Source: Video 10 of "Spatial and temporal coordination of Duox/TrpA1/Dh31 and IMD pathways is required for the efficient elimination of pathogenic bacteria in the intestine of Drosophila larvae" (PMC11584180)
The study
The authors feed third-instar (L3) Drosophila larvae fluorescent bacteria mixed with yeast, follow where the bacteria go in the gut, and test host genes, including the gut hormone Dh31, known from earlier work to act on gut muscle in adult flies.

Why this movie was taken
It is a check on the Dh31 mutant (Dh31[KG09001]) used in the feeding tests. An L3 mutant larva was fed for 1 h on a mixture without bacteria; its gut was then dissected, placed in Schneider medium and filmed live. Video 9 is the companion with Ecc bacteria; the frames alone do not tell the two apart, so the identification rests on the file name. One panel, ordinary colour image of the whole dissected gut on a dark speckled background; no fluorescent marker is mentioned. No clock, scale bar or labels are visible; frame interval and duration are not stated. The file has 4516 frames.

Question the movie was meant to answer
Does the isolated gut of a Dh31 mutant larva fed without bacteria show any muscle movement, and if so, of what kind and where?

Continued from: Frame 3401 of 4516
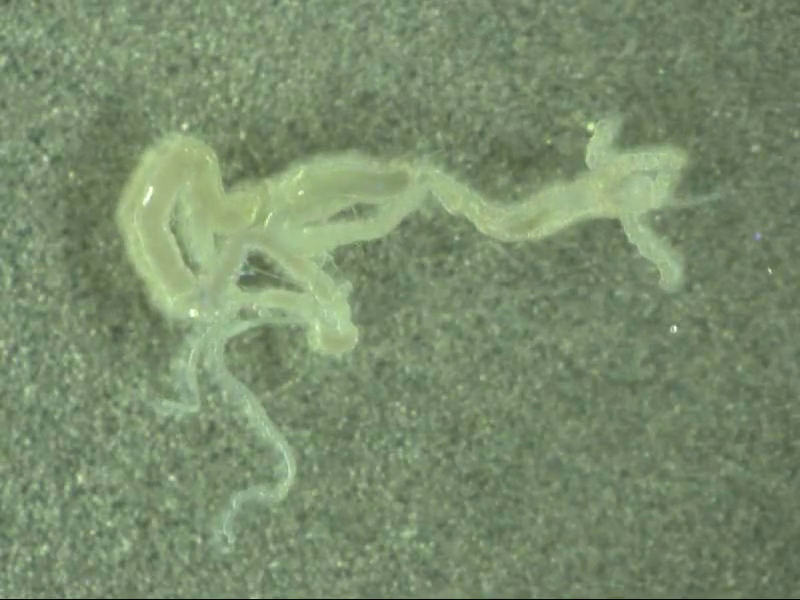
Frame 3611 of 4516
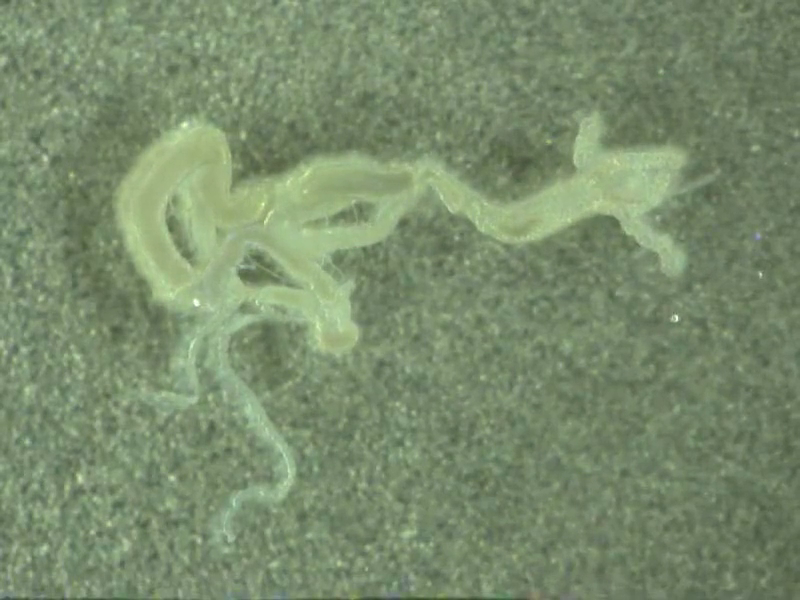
The far midgut loop relaxes gradually from its twitch over about 40 frames and makes no further twitch. Its upper turn rises and its upper part moves outward again, and the space inside then opens slowly while the outer wall hardly shifts. Slow recovery after so abrupt a start again fits a contraction letting go, followed by elastic settling or a change in tone. Near the end the shorter thin tube shifts slightly without the loop snapping.

The anterior midgut sends about six waves to the bend, sending food back toward the caeca at several, and then falls quiet near 3560–3610. During this pause the tube is smooth and food lies compact at the bend. Pauses like this recur between bouts, so the muscle is probably resting rather than failing.

The nearest food-filled limb arches abruptly near 3490 and then begins to flatten slowly, the same fast rise and slow decline as in its earlier bursts.

The free caecum moves anteriorly, returns and moves again, with debris following. No region empties.

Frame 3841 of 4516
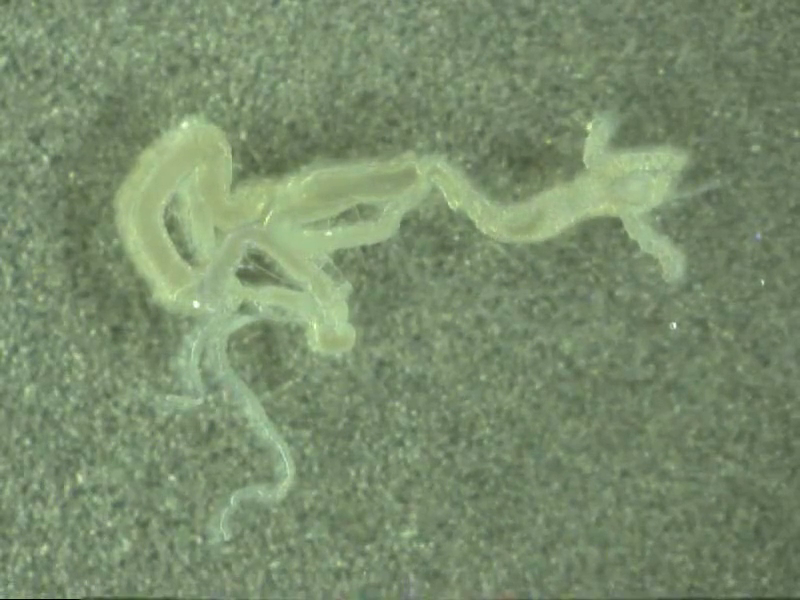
The anterior midgut resumes its rhythm after the pause: about seven waves travel from behind the caeca to the bend, so contraction in this bacteria-free Dh31 mutant gut has not run down. The narrowing, sharp angle and rounding at the bend are successive phases of each passing wave. Nearly every wave squeezes the pocket, food streaks back toward the caeca and then regathers as the tube widens. This backward flow against a junction that stays narrow is local mixing; none visibly passes.

The opposite caecum swings repeatedly but rests mostly anterior, and the probable proventriculus shows more clearly, as if the anterior end has rotated slightly. The free caecum moves little.

The nearest food-filled limb flattens steadily through the whole interval, probably as its longitudinal muscle slowly loses tone. The far loop stays in its resting curve without a twitch. Its quiet during so many anterior waves shows that the waves do not trigger it directly. Both segments remain full.

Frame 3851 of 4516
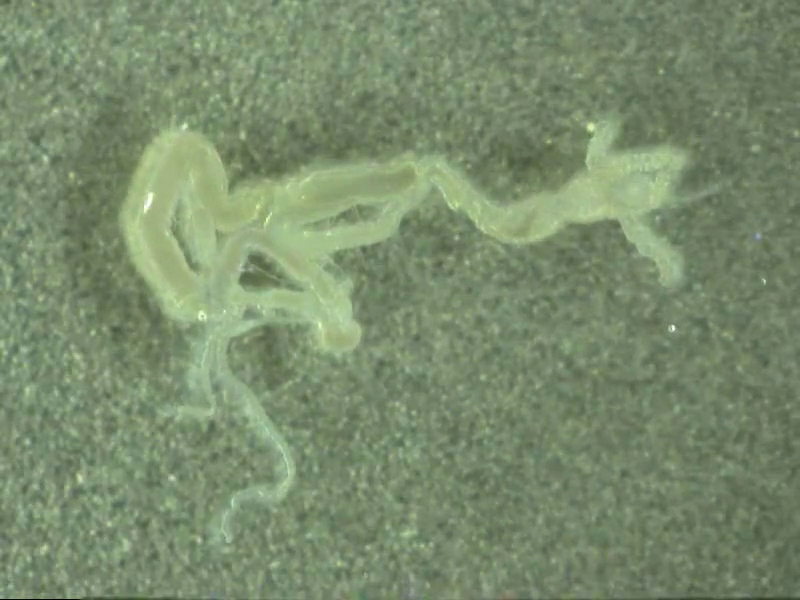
The far food-filled midgut loop straightens abruptly after its long rest, so this posterior activity recurs in the bacteria-free Dh31 mutant gut. The whole change falls between two successive distinct images. The upper turn drops, the lower limb straightens and swings inward, a blunt angle appears midway where the loop had curved smoothly, and the space inside narrows. The bases of the thin tubes gather and the shorter tube is carried with them, while the long tube's far end stays put.

This is the inward-straightening form seen near 2080 and 3111. Such an abrupt start favours active shortening over muscle letting go, probably along the outer side of the loop, although a pull from the segment behind would look similar. New glare on the outer wall shows that some tilting may accompany it.

The anterior midgut and its food pocket barely change between these images and the free caecum shifts only slightly, so the jump is local, not flow or an anterior wave pulling on the loop. The loop stays full, so this movement displaces no visible food.

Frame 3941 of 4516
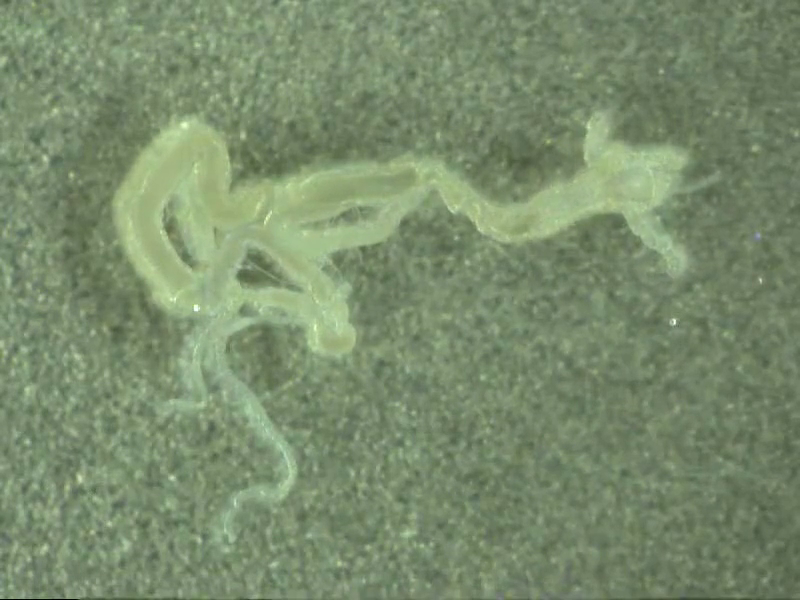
The far midgut loop recovers most of its curve quickly and then settles. Within about 30 frames the space inside has reopened to its size before the jump and the lower end has moved back; the upper turn takes roughly twice as long to rise. The straightening was therefore a short contraction followed by relaxation, and the slow final creep could be elastic settling or returning tone.

The anterior midgut sends about two waves from the caeca to the bend. The indentation behind the caeca is a wave passing, and the bend sharpens and rounds as it arrives. Food slips back anteriorly with each and regathers at the bend, so the mixing continues while the loop recovers.

The free caecum drifts anteriorly and the opposite one swings posteriorly and returns, suggesting slight rotation of the anterior end. The nearest food-filled limb stays flat and still, so its relaxed state is unaffected by the loop's movement. Both the limb and the loop stay full, and no food is seen to pass the junction.

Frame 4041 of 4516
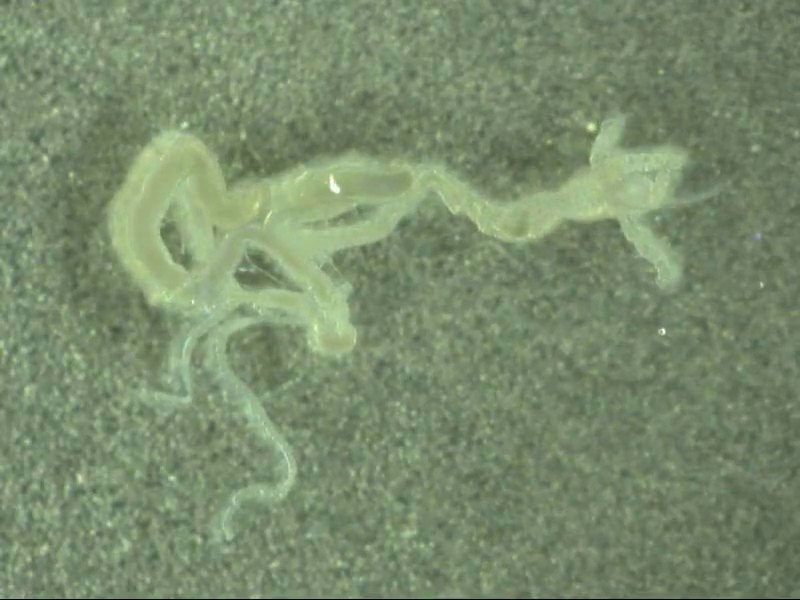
The far midgut loop twitches again at the end, this time in its bowing form. It hardly changes for most of the interval, then its upper turn dips, its lower end and the shorter thin tube swing outward and the inner space rounds out, all within about two images. The long tube's far end stays put. The loop can thus follow an inward twitch with an outward one, as if longitudinal muscle on different sides were active at different times; tilting remains possible.

The nearest food-filled limb begins to arch slightly before the loop moves and continues during the twitch. A contraction starting in the limb and spreading to the loop is possible, as is independent activity in both; a passive pull by the loop alone would not explain the earlier start.

The anterior midgut sends two waves early, pauses near 3980–4030 and then starts another, which forms the waist seen at the end. Food lies compact at the bend during the pause. The opposite caecum moves little. No segment empties.

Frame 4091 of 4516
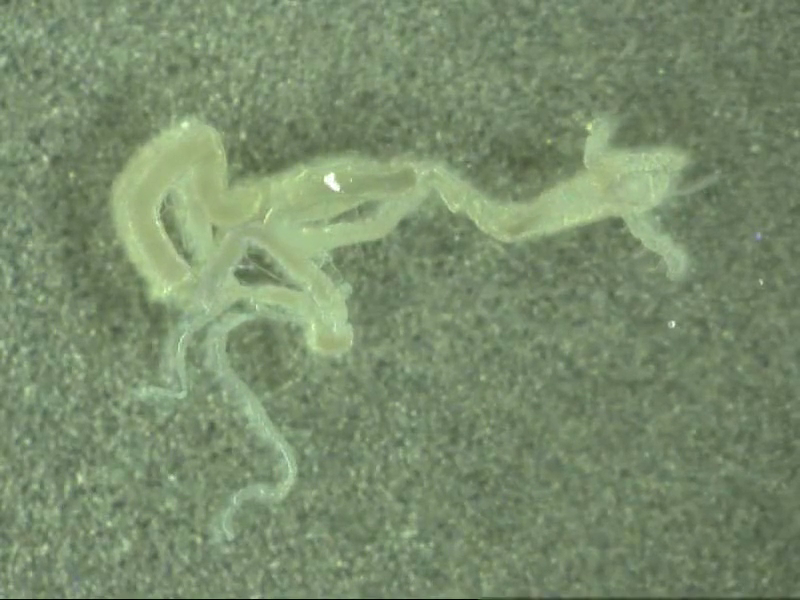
The far midgut loop relaxes from its bowing twitch over this interval. Its upper turn rises and sharpens into a corner, the outer limb moves back inward and the inner space shrinks, quickly at first and then slowly. The lower end returns only partway and the shorter thin tube remains outward. An incomplete return leaves an intermediate shape, probably because some longitudinal tone persists or because the loop has settled in a new position on the dish.

The anterior midgut clears its waist as the wave reaches the bend, and another follows. Both squeeze the food pocket strongly, and food flows back farther toward the caeca than usual, as a long, faint streak. Circular muscle is therefore still strong enough to empty the pocket backward, though not through the junction.

The free caecum swings anteriorly and the opposite one leans posteriorly, again suggesting rotation, and debris follows. The nearest food-filled limb stays arched. Motility persists in this bacteria-free Dh31 mutant gut without visible transport.

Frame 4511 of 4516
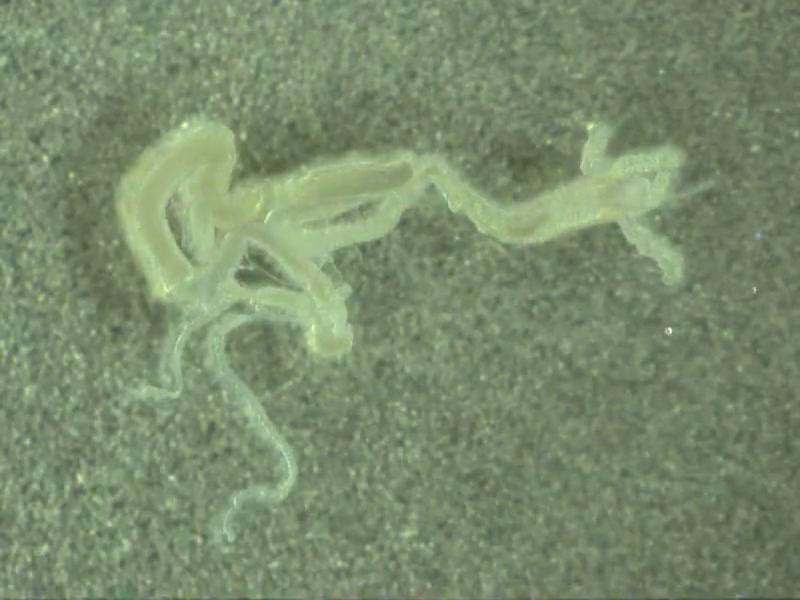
The anterior midgut muscle sends about twelve more waves to the bend, so this bacteria-free Dh31 mutant gut is still peristaltic as the movie ends. They come about every 30 frames until about 4360 and are more widely spaced after that. Most squeeze the pocket, and food flows back far toward the caeca before regathering at the bend. The opposite caecum swings repeatedly and the free one less.

The nearest food-filled limb arches abruptly near 4240, more strongly than at any earlier time, and then flattens slowly. The far loop twitches about 50 frames later: its upper turn dips, its lower end and the shorter thin tube swing outward, and it recovers within about 30 frames. As before the previous twitch, the limb acts first, so activity may spread posteriorly, but two cases cannot establish this. The loop then lengthens slowly, consistent with falling tone.

Overall, the isolated mutant gut shows anterior peristaltic waves that stop at the junction, and intermittent posterior twitches, without visible emptying. Normal Dh31 levels and a bacterial meal are therefore not required for motility, though residual Dh31 remains possible, and without a control its strength cannot be judged.

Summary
The larval gut is an epithelial tube wrapped in circular and longitudinal visceral muscle. In this isolated Dh31 mutant gut, fed without bacteria, the muscle stays active without the brain. No time scale is given, so times are frame numbers. From the start, the anterior midgut is peristaltic: rings of narrowing, probably circular muscle, form behind the caeca and travel to the bend in about 20 frames. About 128 waves pass, typically one every 30 frames, with pauses near 505–620, 1620–1670, 2350–2395, 3560–3610 and 3980–4030. From about 1741 most waves also squeeze the food pocket at the bend, and food flows back toward the caeca before regathering. None is seen to cross the narrow junction. The nearest food-filled limb arches in abrupt bursts (for example 1600, 2450 and 4240) and flattens slowly. The far loop twitches about thirteen times, first near 250, then near 860, 1410, 1760, 2080, 2210, 2830, 3111, 3321, 3401, 3850, 4040 and 4290. Each twitch starts within one to three distinct images and recovers more slowly. Longitudinal muscle is the likely driver. The loops stay full.

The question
Yes, the muscle moves. The movie clearly shows contraction waves travelling posteriorly through the anterior midgut, from the caeca to the bend: after the pause, a notch moves along the tube between 625 and 649. It also clearly shows brief posterior twitches; compare 3841 with 3851, or 4025 with 4041. Active contraction is likely there, because the fast start and slower recovery resemble a muscle twitch, though tilting contributes. The waves do not visibly continue through the junction, and nothing empties. Motility therefore does not require a bacterial meal or normal Dh31; this allele is a strong hypomorph, with greatly reduced contractions at the larval junction (PMC2933646). One gut without a control or time scale cannot show whether wave strength, rate or response to bacteria is normal.

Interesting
1. The far loop twitches in two forms, most often bowing with its lower end swinging outward, less often straightening with it moving inward (2080, 3111 and 3850). Longitudinal muscle on opposite sides could act at different times, or the next segment could pull on the loop. The twitches are clear; their cause is uncertain. Muscle calcium imaging with side-view filming, with and without a contraction blocker, would separate these.

2. The anterior waves run toward the junction, yet food flows backward. The junction stays narrow and quiet, so it may act as a closed valve and turn peristalsis into mixing. Loss of Dh31 could explain its quietness, since Dh31 promotes contractions there (PMC2933646), but dissection or low filling could too. I am fairly confident of the backflow and less so of the cause. Tracking coloured beads in mutant and control guts, with added Dh31, would test this.

3. The anterior waves recur about every 30 frames, while far-loop twitches come irregularly, 80 to 620 frames apart, and during long quiet spells of the loop the waves continue. The regions probably have separate pacemakers. The limb arched before the last two loop twitches, so activity might sometimes spread posteriorly; that rests on two cases. Recordings from separated segments would test both.

